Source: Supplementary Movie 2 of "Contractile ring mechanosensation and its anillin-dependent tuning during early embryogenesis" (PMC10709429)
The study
The authors film one-cell embryos (zygotes) in 4D, without compressing them, to ask how the contractile ring, which is known to close off-centre in this cell, responds to mechanical conditions in the cell cortex.

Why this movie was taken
It is part of the basic description of the cell surface during division. Grey signal is non-muscle myosin II (NMY-2::GFP, endogenously tagged), shown as a 3D projection of the cell surface. The imaged strain also carries a GFP centriole marker. No mutation or knockdown is stated for this movie. Two panels: left, the cortex on the side labelled "Leading edge" (where furrowing starts); right, the opposite side, labelled "Lagging edge". Whether both views come from one embryo is not stated. Anterior is left, posterior right. Stacks of 31 planes, 1 µm apart, were taken every 5.6 s; the printed clock runs from 0 to 330.99 s relative to cytokinesis onset. No scale bar.

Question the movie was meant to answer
How does cortical myosin move on each of the two sides of the cell during cytokinesis, in which directions and when, and do the sides differ?

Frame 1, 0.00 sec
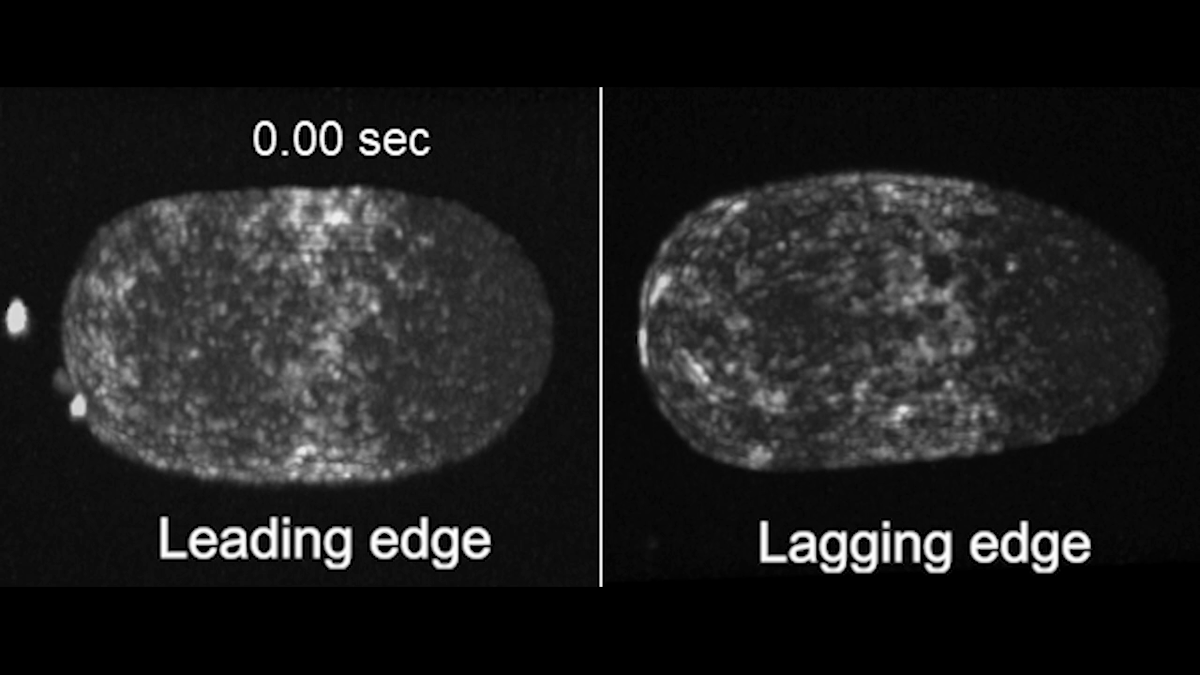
The C. elegans zygote is about to divide by tightening a contractile ring built from its own cortex, a thin actin network under the membrane that non-muscle myosin II (NMY-2) pulls on. In work on this embryo, signals from the anaphase spindle activate the GTPase RhoA at the equator, which promotes actin assembly and switches myosin on, while the asters dampen contractility near the poles. Because the cortex is a connected, viscous sheet, local contraction can drag neighbouring material along as cortical flow. The ring closes off-centre, furrowing first on one side, so the movie asks whether myosin flows differently on the leading and lagging sides.

At cytokinesis onset, myosin is already gathering at the equator on both sides, but neither surface has visibly indented. It forms a broad belt of separate clusters, not yet a tight ring; on the lagging side the belt is patchy, with myosin-poor gaps. Myosin also marks the anterior cortex and is sparse posteriorly, most clearly on the lagging side, in keeping with the zygote's anterior-posterior polarity. Short anterior streaks there probably reflect myosin along actin bundles. One frame cannot show flow direction, and if these are two embryos, differences may partly be individual.

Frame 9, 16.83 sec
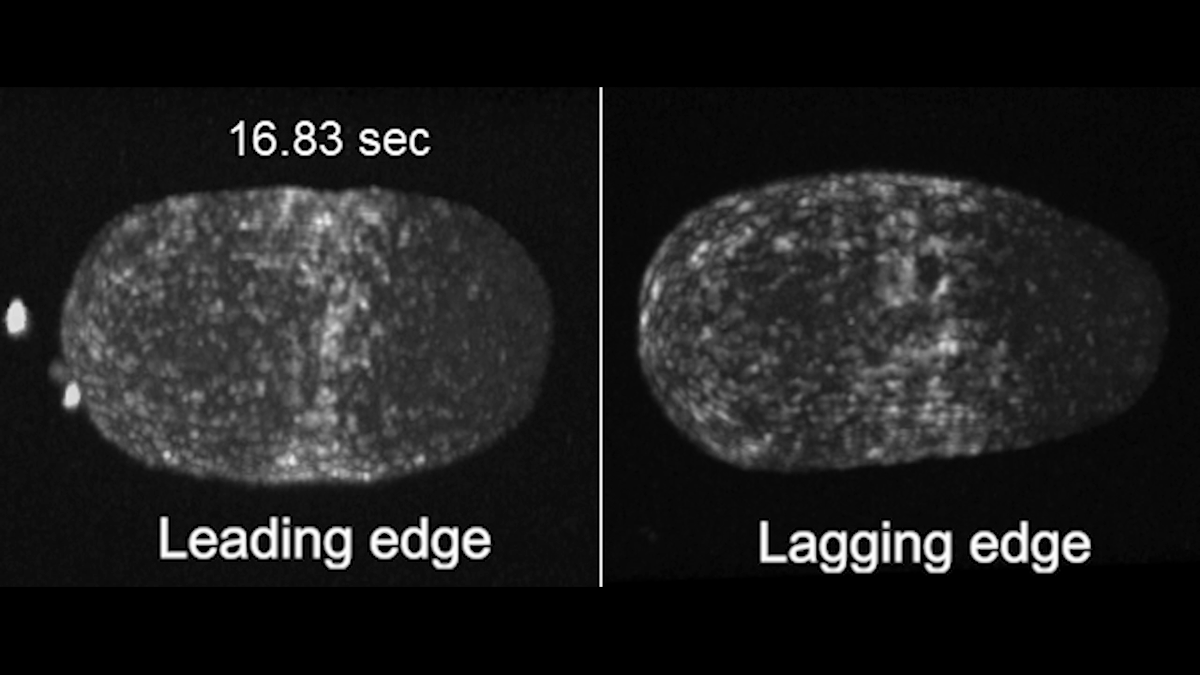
The equatorial cortex is already flowing and being compressed on both sides. On the leading side the posterior and equatorial cortex slides toward the anterior, fastest just posterior to the belt (nearly 1% of embryo length per 5.6 s) and almost not at all in the anterior half. Because cortex arrives faster than it leaves, the belt narrows by about a third and brightens, becoming a more continuous ring precursor with at most a hint of a notch. Active RhoA probably keeps recruiting myosin there too, and this view cannot separate the two contributions.

The lagging cortex flows the same way, somewhat faster: its belt shifts anteriorly as a recognisable pattern while the embryo outline stays put, with the posterior cortex moving faster still and the anterior cortex lagging behind. That speed difference compresses the belt, but it stays broad and broken, and its myosin-poor gap persists while moving forward.

The brightest anterior clusters fade within about 10 s, leaving finer myosin. They fade largely in place, which suggests disassembly rather than transport, possibly reflecting the clearing of polar contractile proteins by asters and Aurora A reported in this embryo.

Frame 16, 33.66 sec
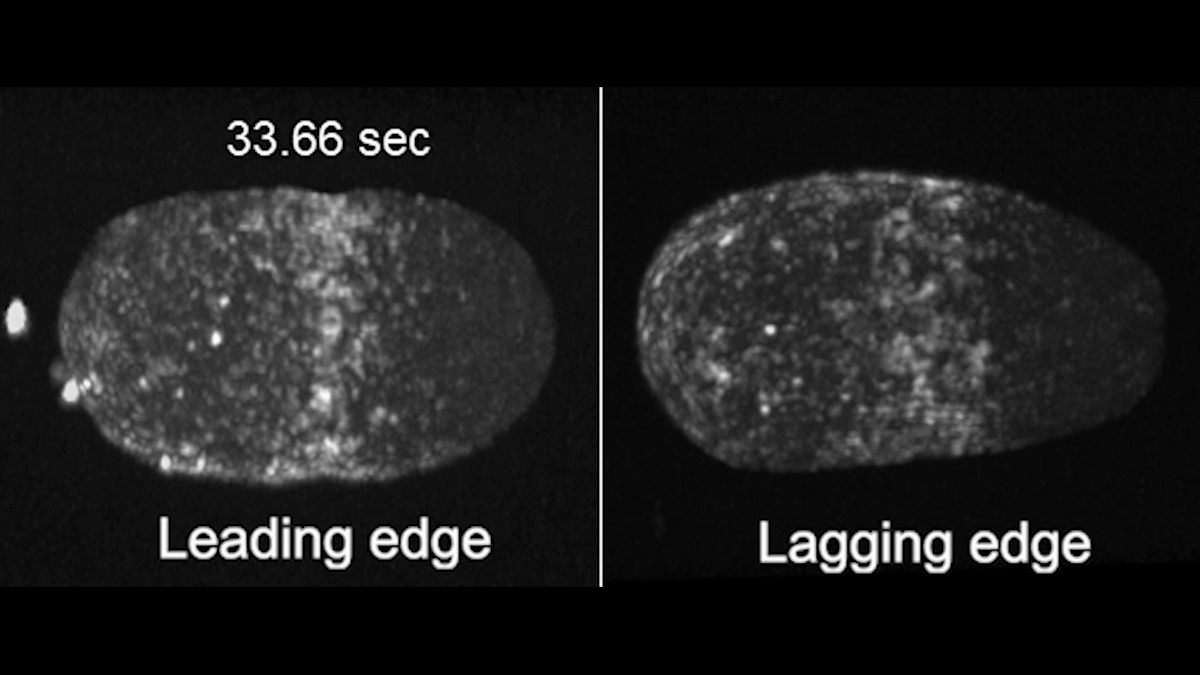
Both sides keep carrying posterior cortex toward the anterior and into the equator, while the anterior half hardly moves. In other work on this zygote, anterior-directed flow has been proposed as a main driver of ring assembly (PMC7546906). On the lagging side the whole belt travels anteriorly by roughly 2% of embryo length in 17 s and the cortex behind it by about 3%, with the cell outline unmoved, so this cortex moves as a connected sheet, probably pulled by higher tension ahead of it than behind. The myosin-poor gap shrinks and largely disappears; compression and new recruitment could both close it.

On the leading side, the posterior cortex approaches the band at a similar speed. The band stays compact but clustered, and its margins now show a shallow notch, so contraction is starting to bend the surface. No comparable indentation is clear on the lagging side.

Anterior myosin keeps thinning on the lagging side, where streaks shorten and fade, consistent with continuing polar disassembly. A few bright, round dots appear anteriorly in both views. Some may be centrioles, which also carry GFP, but the leading view has too many for all to be one centriole pair; others may be compact myosin clusters.

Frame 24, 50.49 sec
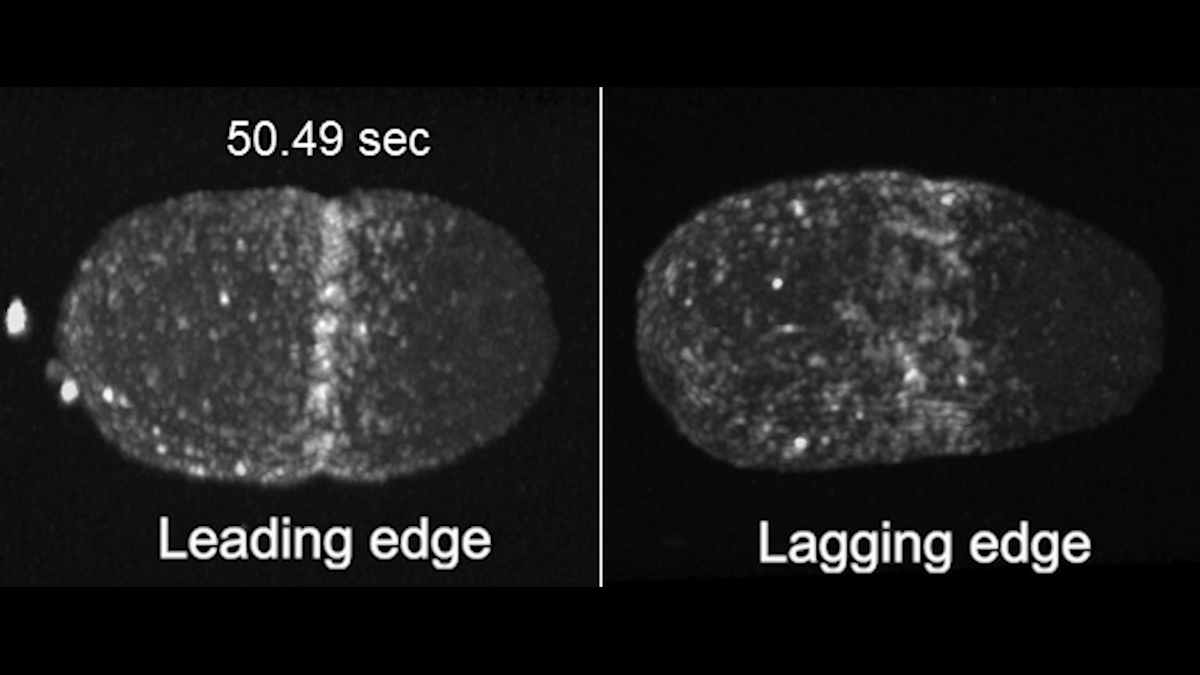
The leading equatorial cortex is becoming a contractile band: its myosin brightens by about half while its width falls only slightly, and the notches at both margins deepen, so furrowing is clearly under way. Posterior cortex keeps flowing anteriorly into it, whereas the anterior cortex is nearly still until about 45 s. Myosin therefore arrives mainly from the posterior side so far; the thinning just anterior to the band must owe something to local loss or to clusters joining the band, and recruitment probably adds to the brightening.

The lagging cortex remains broad and unfurrowed, and its belt is patchy again. The belt and the cortex posterior to it still drift anteriorly, but a patch farther forward does not follow, so the cortex between them is being compressed rather than moving uniformly. From about 34 s the belt also begins to slip sideways, toward one flank.

Some anterior dots now persist: on the leading side one stays nearly in place for about 17 s from 39 to 56 s in a neighbouring pair, and others fade sooner. That fits compact cortical clusters, although vesicles remain possible. Evenly spaced lines along the lower flanks may be plane-to-plane projection steps rather than actin bundles.

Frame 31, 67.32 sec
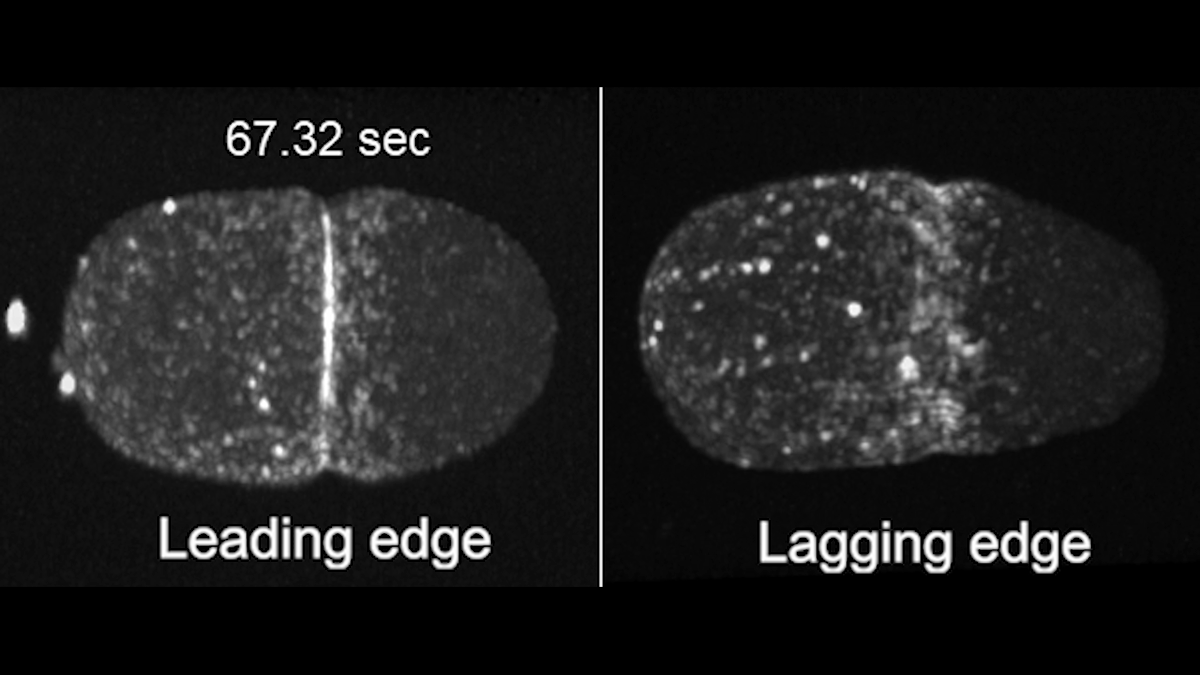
The leading edge has turned its clustered band into a true furrow: within 17 s it narrows to roughly half its width and becomes a thin, bright, almost unbroken line. Flow now converges on it from both sides. The posterior cortex speeds up toward the anterior, and from about 50 s the anterior cortex reverses its earlier stillness and moves posteriorly at about 1% of embryo length per 5.6 s, so the new line is probably drawing in cortex. Ingression also stacks myosin from both walls in the projection, so the sharpness and brightness are not all new material.

The lagging cortex does not converge this way. Its belt and posterior cortex still drift anteriorly, but more slowly, and the motion largely stops by about 67 s. Over the same time the belt pattern slips toward one flank, perhaps a slight turning of the cell or chiral cortical flow like that reported in the zygote (PMC4269833). Shallow notches now mark its margins, suggesting that furrowing is spreading around the circumference, although the lagging face remains a broad, clustered belt.

Anteriorly, round dots multiply on the lagging side, some in rows along the long axis. Several can be followed for 10 s or more; their identity remains uncertain.

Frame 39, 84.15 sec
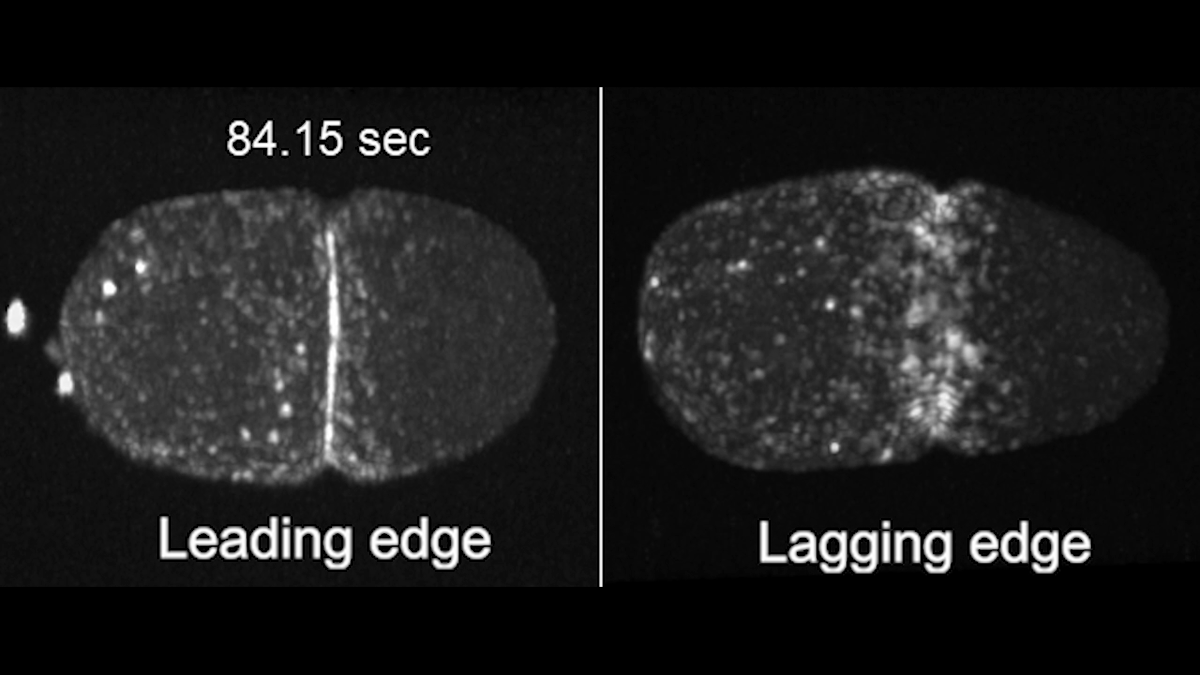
The leading side now shows strong flow into the furrow from both directions. On the anterior side, a group of small dots moves posteriorly over 17 s and closes about a quarter of its distance to the furrow, which itself shifts slightly posteriorly. On the posterior side, myosin clusters move anteriorly at a similar speed (about 1.3% of embryo length per 5.6 s), so the myosin-rich strip behind the furrow narrows largely by being pulled in. Dots nearest the anterior pole move much less. The cortex therefore probably stretches near the pole while the contracting ring reels in the cortex between, as flow maps of this embryo indicate (PMC6063732).

The bright furrow line extends toward one flank, mostly by 79 s, and starts to retreat from the other as both notches deepen.

The lagging belt does not collapse into a line, and its anterior-directed drift has almost stopped. Instead, clusters near its two flanks begin to move along the belt toward its middle as the notches deepen, a circumferential flow. The formerly brightest cluster fades in place while others strengthen, so local turnover contributes as well. The large anterior dots fade, and finer clusters spread over that cortex.

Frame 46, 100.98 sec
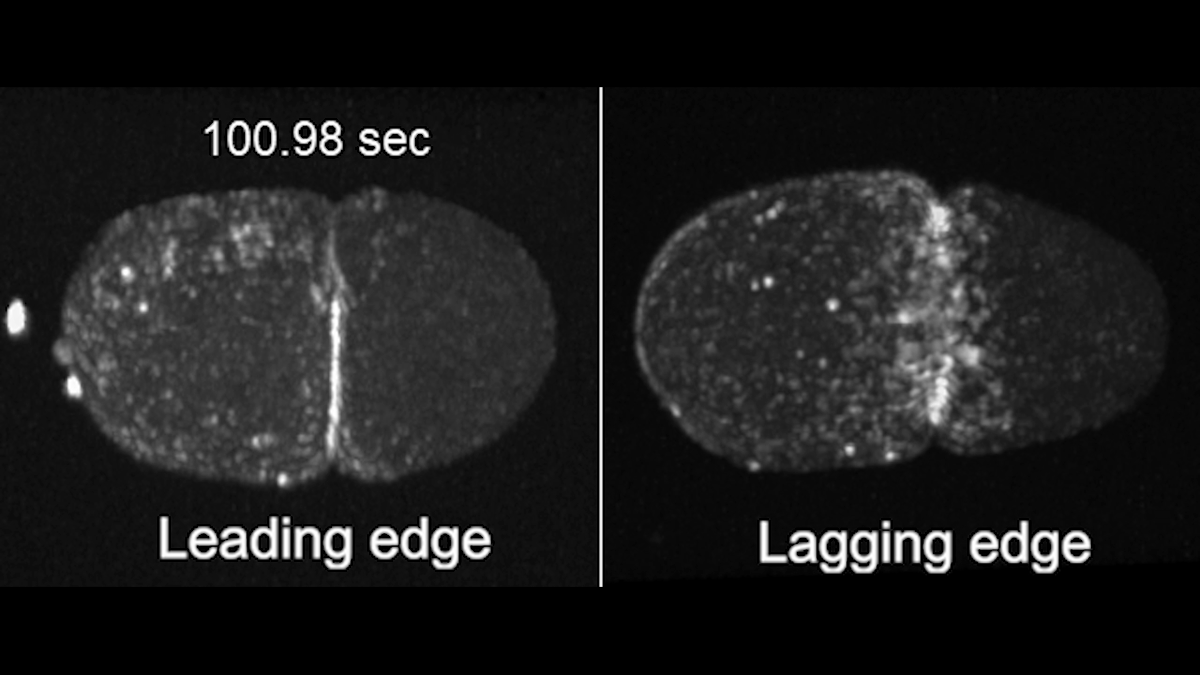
On the leading side, flow into the furrow is near its fastest and reaches far toward both poles: the anterior cortex moves posteriorly at about 2% of embryo length per 5.6 s close to the furrow, slower nearer the pole, while the remaining posterior clusters move anteriorly almost as fast. A myosin cluster just anterior to the furrow closes roughly half its remaining distance between about 90 and 101 s. A bright dot nearer the anterior pole drifts posteriorly and toward one flank, where myosin patches brighten and also shift posteriorly. The ring is probably pulling through a connected cortex, while the patches' brightening suggests local assembly too.

The bright furrow line shortens, mainly at the flank opposite the one it had spread toward. Thin, diverging strands remain there. Ring myosin may be moving inward, beyond the projected surface, or leaving locally; this view cannot separate them.

On the lagging side, flow along the long axis is weak; a bright anterior dot hardly moves. Motion there is mainly circumferential: clusters beside the deep notches travel along the belt toward its middle and compact, most sharply at one notch. The inward folding of the flanks probably carries this cortex with it, with the middle still broad and clumpy.

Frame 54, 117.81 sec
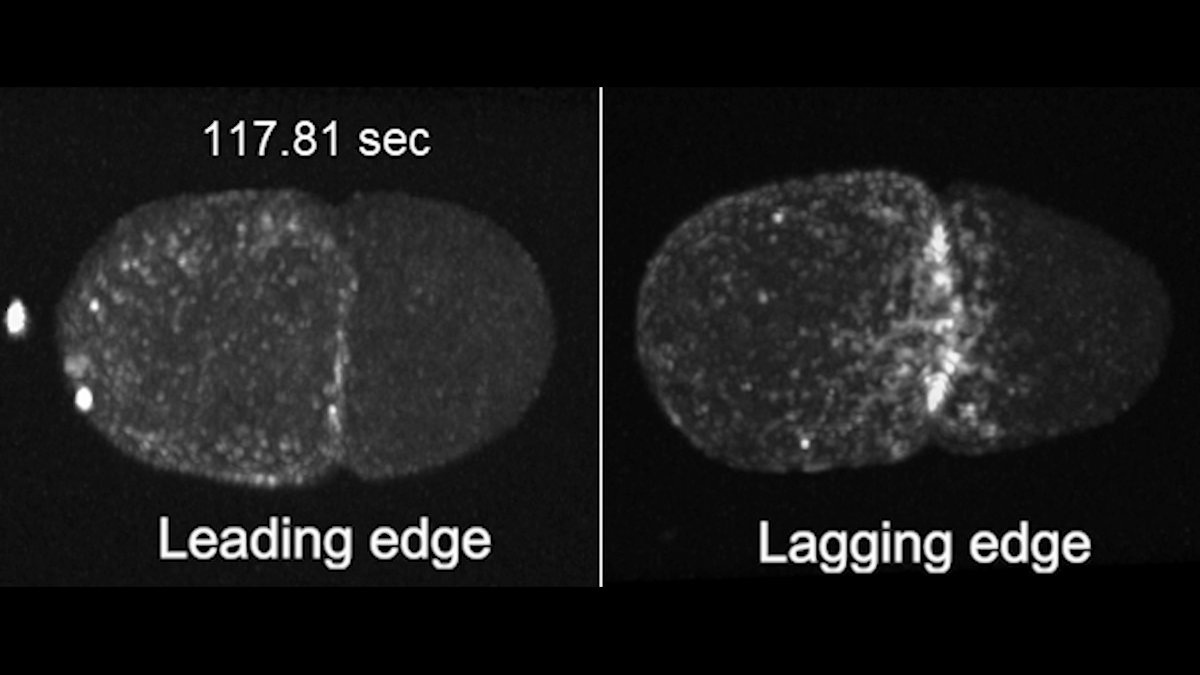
The leading furrow is passing beyond what a surface view can show. Its bright myosin line thins and breaks into short segments, mostly between about 107 and 112 s, and the fading continues from the flank where the line had already shortened, leaving a faint boundary between the two halves. The ring has probably ingressed deeper, where the projection captures less of it, rather than simply disassembled, though local myosin loss could add to the fading. Flow continues across much of the anterior side: the cortex still moves posteriorly at more than 1% of embryo length per 5.6 s, although a bright dot near the pole does not join it. Too few clusters are left posterior to the furrow to follow.

The lagging side is now building its own furrow line. Bright segments beside the two notches lengthen and nearly meet across the middle, while clusters travel along the belt toward that middle, faster from one flank; the whole surface also turns slightly the same way. The line therefore forms at least partly by circumferential transport and inward folding of the flanks, not only by local compaction. A strand runs anteriorly from its middle, perhaps myosin on aligned actin bundles. Along the long axis, flow is still weak: slow anterior-directed drift posteriorly and almost none anteriorly.

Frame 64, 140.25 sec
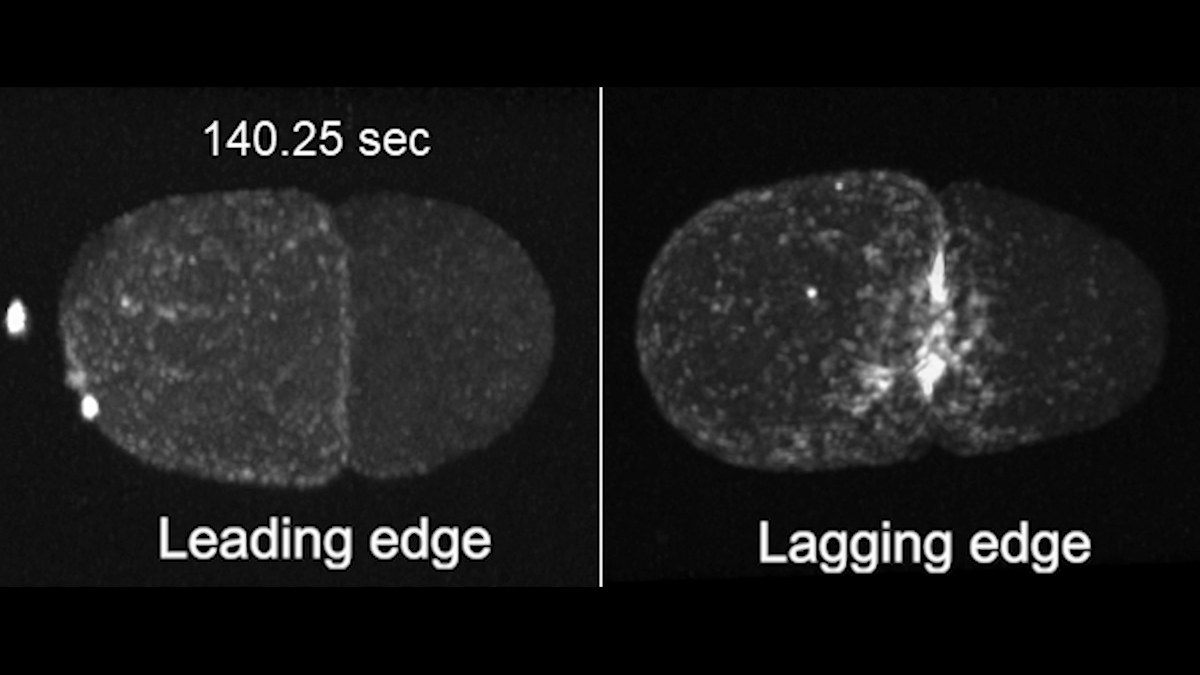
The ring is closing toward the lagging side, and that surface now carries the main myosin-rich furrow. The outer ends of its two bright segments draw together steadily, shortening the span by about a fifth. Clusters in and beside the belt keep moving along the circumference toward its middle, which fits flanks folding inward while the last exposed part of the ring shrinks. The line is still uneven in its centre, although a middle cluster joins one segment by 140 s.

Along the long axis the lagging cortex moves little: the posterior cortex creeps anteriorly toward the furrow, and the anterior cortex is nearly still. Just anterior to one segment, a myosin patch brightens from about 129 s without approaching the furrow, which favours local assembly over inflow there. The strand I noted earlier is lost, so it was not a lasting bundle. A bright anterior dot that appears by about 135 s stays put.

On the leading side, the last bright furrow segments disappear by about 123 s, leaving a faint boundary where the daughter surfaces probably meet above the ingressed ring. Anterior myosin patches change shape and disperse while still shifting posteriorly; this flow slows through the interval and has nearly stopped by about 140 s.

